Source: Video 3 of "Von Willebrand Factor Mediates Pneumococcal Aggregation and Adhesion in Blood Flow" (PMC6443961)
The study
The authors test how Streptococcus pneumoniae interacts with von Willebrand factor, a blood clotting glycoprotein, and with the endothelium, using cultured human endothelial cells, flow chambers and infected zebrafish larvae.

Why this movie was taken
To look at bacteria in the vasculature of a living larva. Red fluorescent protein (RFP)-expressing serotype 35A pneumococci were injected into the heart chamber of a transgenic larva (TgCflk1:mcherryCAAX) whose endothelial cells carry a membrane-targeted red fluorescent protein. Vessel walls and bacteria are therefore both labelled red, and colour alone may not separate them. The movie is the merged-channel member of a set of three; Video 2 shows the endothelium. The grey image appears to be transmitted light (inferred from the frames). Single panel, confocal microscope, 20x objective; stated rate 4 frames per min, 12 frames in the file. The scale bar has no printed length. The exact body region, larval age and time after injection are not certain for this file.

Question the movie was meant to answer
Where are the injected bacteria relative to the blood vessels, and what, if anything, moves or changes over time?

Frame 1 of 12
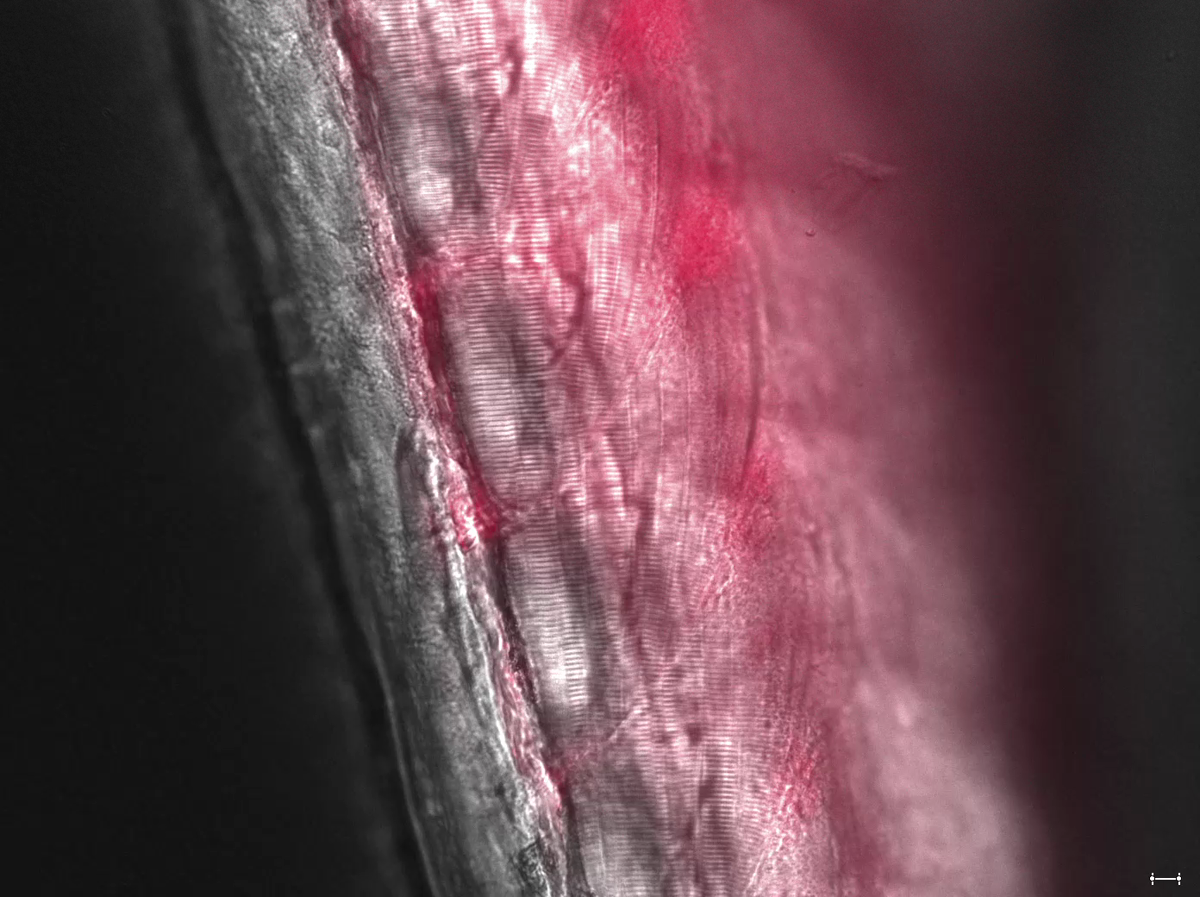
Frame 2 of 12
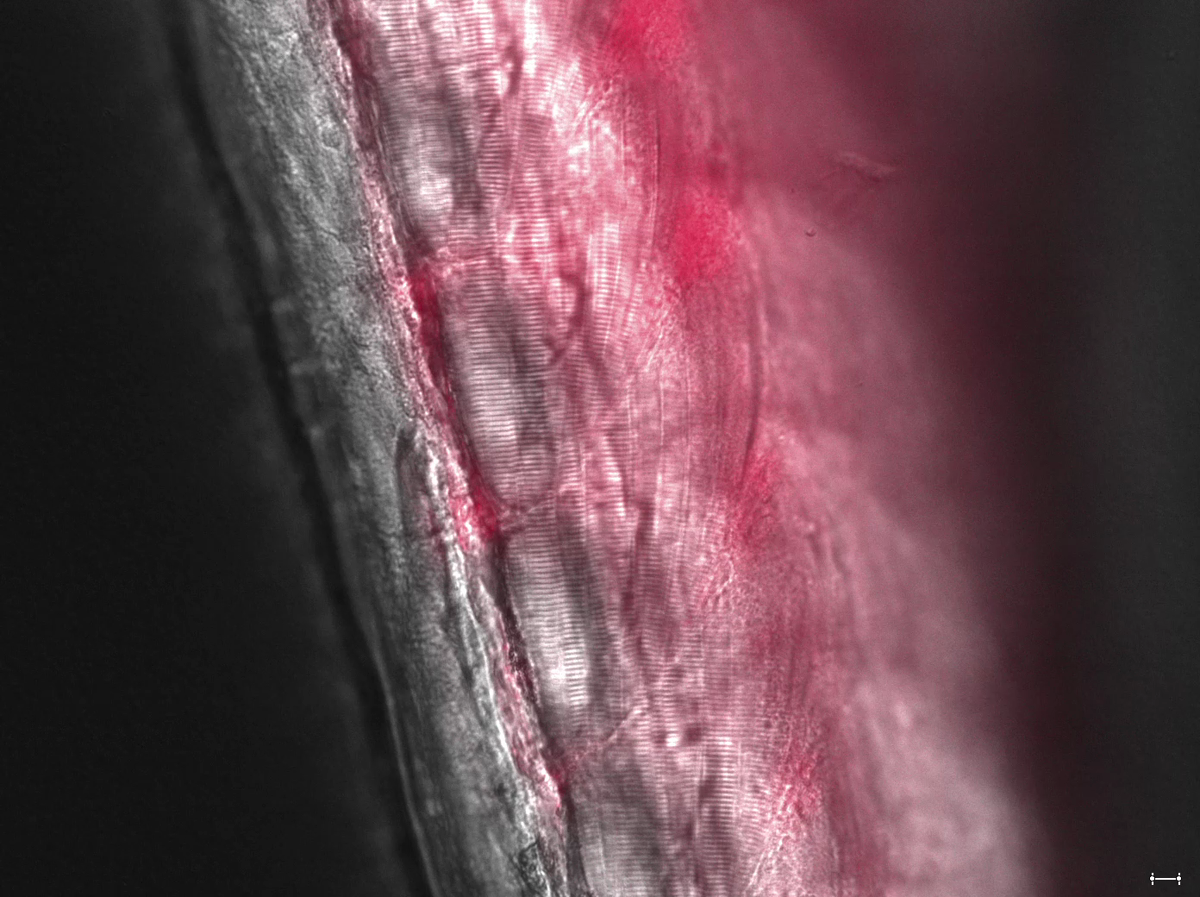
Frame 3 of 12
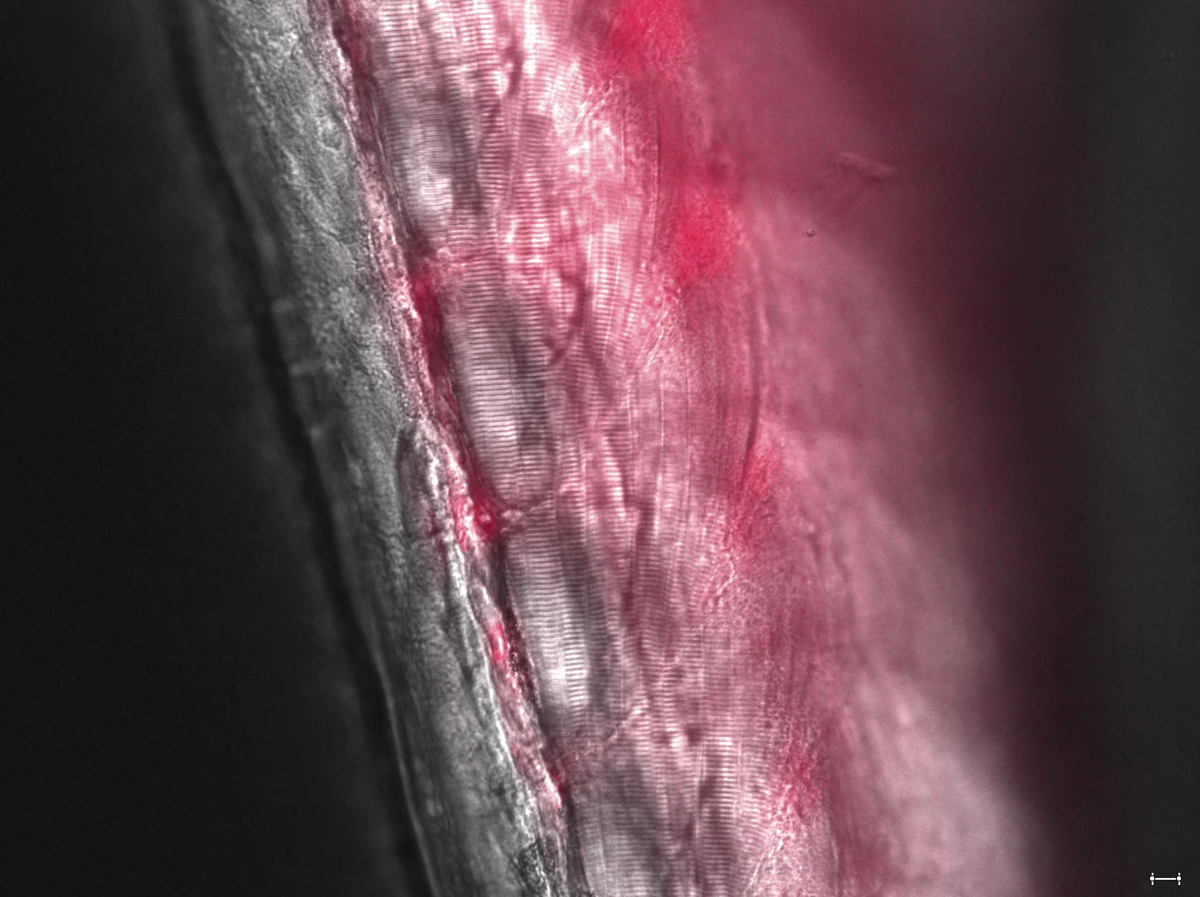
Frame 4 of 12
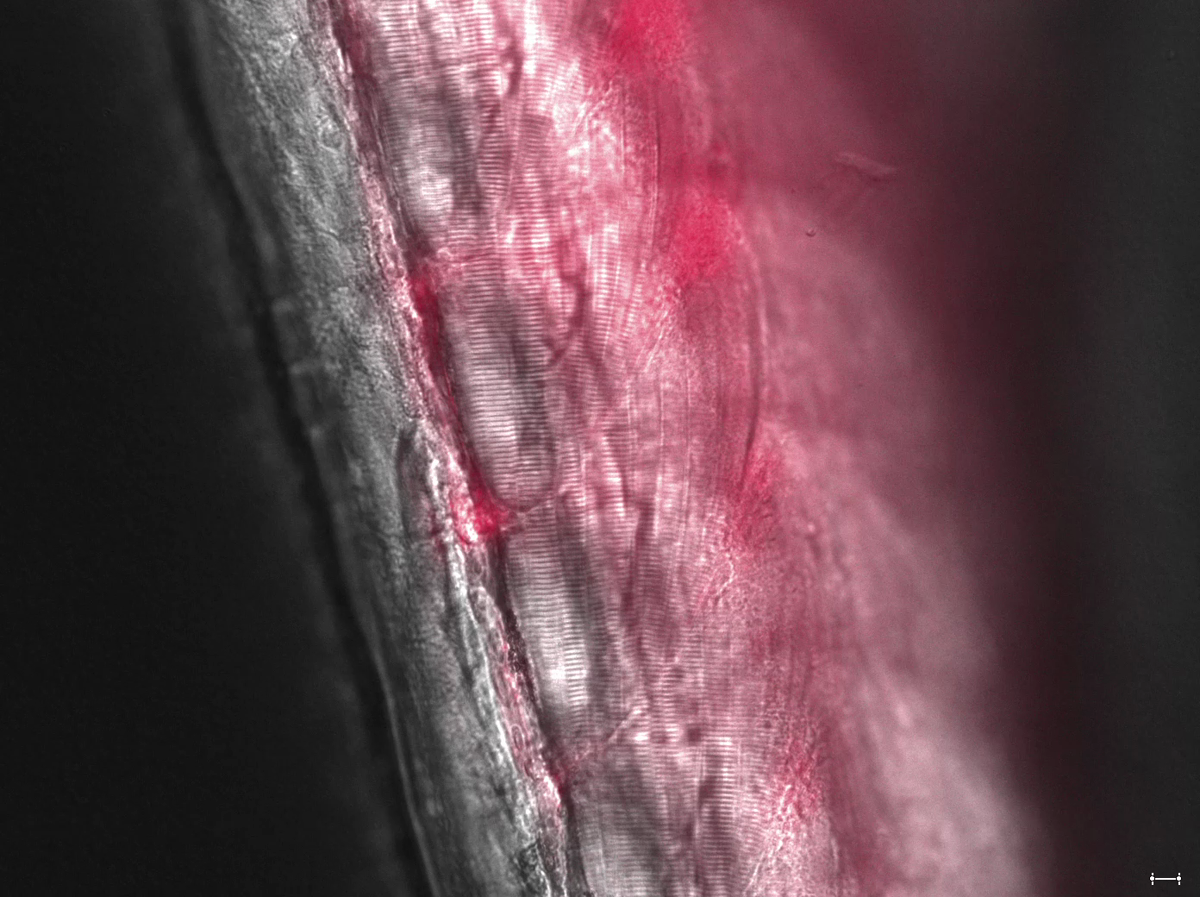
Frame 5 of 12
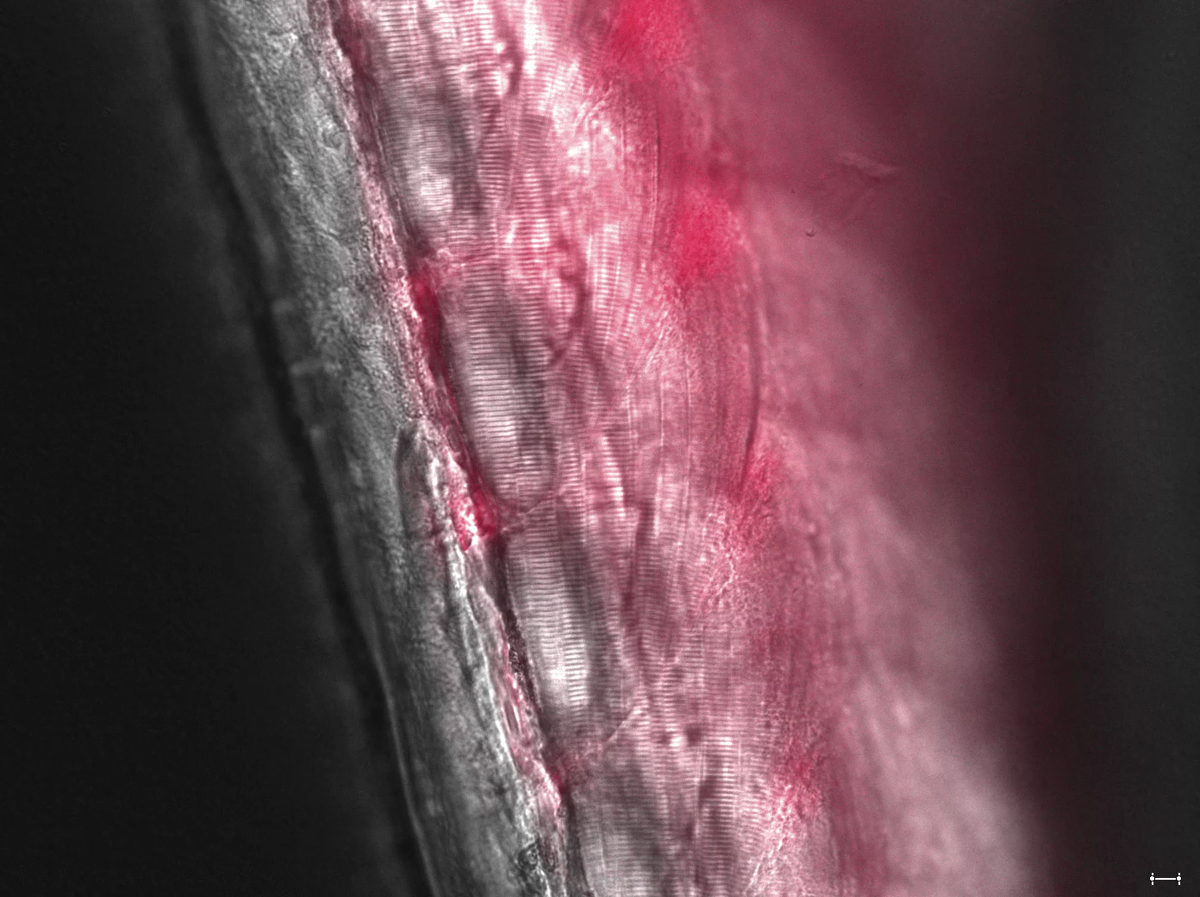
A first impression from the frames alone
A large two-lobed labelled body is in the vessel in one exposure only. Seen in frames: a two-lobed labelled body, lying lengthwise, is present in frame 3 and absent in frames 2 and 4. By the notes it is about 14 by 3.4 micrometres, assuming 1.9 micrometre sarcomeres. Muscle beside it stays in register, so a focus shift is unlikely. Established knowledge: this is far larger than a single pneumococcus, and pneumococci cannot swim. Inference: blood carried in a bacterial aggregate, or one or two cells laden with bacteria. An aggregate this large would matter for lodging in small vessels and for the idea that von Willebrand factor links bacteria, although that protein is not reported here. A brief stop at the wall cannot be told from passage.

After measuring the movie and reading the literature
A large red body briefly appears in a vessel
In one infected zebrafish larva, one picture of twelve shows a bright red, two-part patch about 10-14 micrometres long in a blood vessel; it is real, but because bacteria and vessel cells are both red it could be a clump of bacteria, a blood cell carrying bacteria, a red host cell, or something smaller smeared by blood flow.

The tests that would identify this body cannot be run on these files: no uninfected transgenic sibling, second colour, phagocyte marker or fast imaging. Two tests that could be run gave no help. Bright-field change within the body's outline is only 4th largest of 12 frames, and a smeared smaller object is not excluded, since one cross-profile accounts for up to 97% of the image.

The observation itself stands. In one larva, one frame of twelve shows a bright two-lobed red object in the vessel between the middle and lower junctions, and it is in the separate red channel as well as the merge. Its red flux is 80,926, against -1,587 to 7,003 in the other eleven frames, and its signal is ten times the largest background value along the vessel in frames without transients. The picture does not shift by more than a quarter pixel, sharpness is unchanged, and a fixed punctum nearby keeps its brightness. It measures about 10-14 by 3-5 um.

It has company: a small round spot in frame 2 and a bright body at the middle junction in frame 4, at other sites. So 3 of 12 frames hold a labelled transient, and frames 5-12 none of that size. At 15 s intervals these cannot be linked.

Labelled material carried by blood is well supported; what it is remains untested. A cell carrying bacteria (30%) leads narrowly, from precedent: larval phagocytes fill with injected E. coli, and macrophages take up pneumococci. A free aggregate (25%) would fit the paper's theme, but the paper saw aggregates in fixed larvae after human VWF pre-incubation and only single diplococcoid bacteria without it. A circulating flk1 host cell (25%) is possible, though the body outshines every fixed structure in its frame (183 against 146). Smear or two neighbours takes about 18%; a wider lower lobe argues against smear only weakly.

The paper shows this larva as number 3 of Figure S3. Its single arrow marks the middle junction, not this site, and I found no mention of the body. The nearest independent result is pneumococci clogging vessels of kdrl:mCherry zebrafish, with separable colours. What is left as new is one unidentified event.

Nothing here tests VWF, and a brief stop cannot be told from passage. The useful lesson is modest: when bacteria and endothelium share a colour, passing bodies should not be called bacteria without uninfected siblings.

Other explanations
1. Free bacterial aggregate, about 25%. For: two lobes; brighter than fixed structures in its frame (183 against 146); aggregates up to 10 um after human VWF pre-incubation. Against: without it the paper saw only single diplococcoid bacteria at 5 h; pre-incubation is described for the last experiment, not this larva; stated dose only 600 cfu.
2. Circulating flk1:mCherry host cell, about 25%. For: flk1+ aortic cells detach and circulate (review); right size. Against: brighter than any fixed endothelium in the frame; no membrane ring seen. Not testable without uninfected siblings.
3. Smaller object smeared by flow, or two chance neighbours, about 18%. For: aligned with the vessel; exposure time not given; rank-1 profile up to 97%. Against: lower lobe is wider (11-13 against 8-9 px) and its centre drifts about 4 px sideways; frame 2 spot is round, though it may have moved more slowly.
4. Focus, registration, display or splice artefact, under 2%: controls in checks.

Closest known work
Nearest: PMC6443961 (source, opened): same recording; reports circulating bacteria and, in fixed larvae after VWF pre-incubation, aggregates up to 10 um. Left as new: only that one unreported transient body, unidentified, is visible in its live movie.
PMC4992281 (opened): GFP pneumococci clog vessels in kdrl:mCherry zebrafish; same bacterium and host, separable colours; lodged masses, not a transient body.
PMC5105072 (opened): DsRed E. coli circulate, then form large foci in macrophages; same kind of object, other bacterium.
PMC12758243 (opened): zebrafish macrophages take up intravenous pneumococci; younger larvae, mostly fixed.
PMC8539454 (opened): review, flk1+ cells leave the aorta and circulate; supports the host-cell rival.
PMC7494747 (opened): review repeating the 10 um observation.

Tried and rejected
Focus, drift, saturation and merge artefacts: rejected. Identification from bright field: failed; frame 3 ranks 4th of 12 for change in the outline, and a similar refractile streak is near there in frame 1 without red. Rejecting smear by lobe width: my first report leaned on this too hard; a rank-1 fit of up to 97% leaves smear open. Counting bacteria by flux ratio to a punctum (about 100): not claimed, since puncta may be host signal. Tracking one object through frames 2-4: unprovable at 15 s, unequal fluxes (8,350, 80,926, 48,052) and positions that reverse direction.

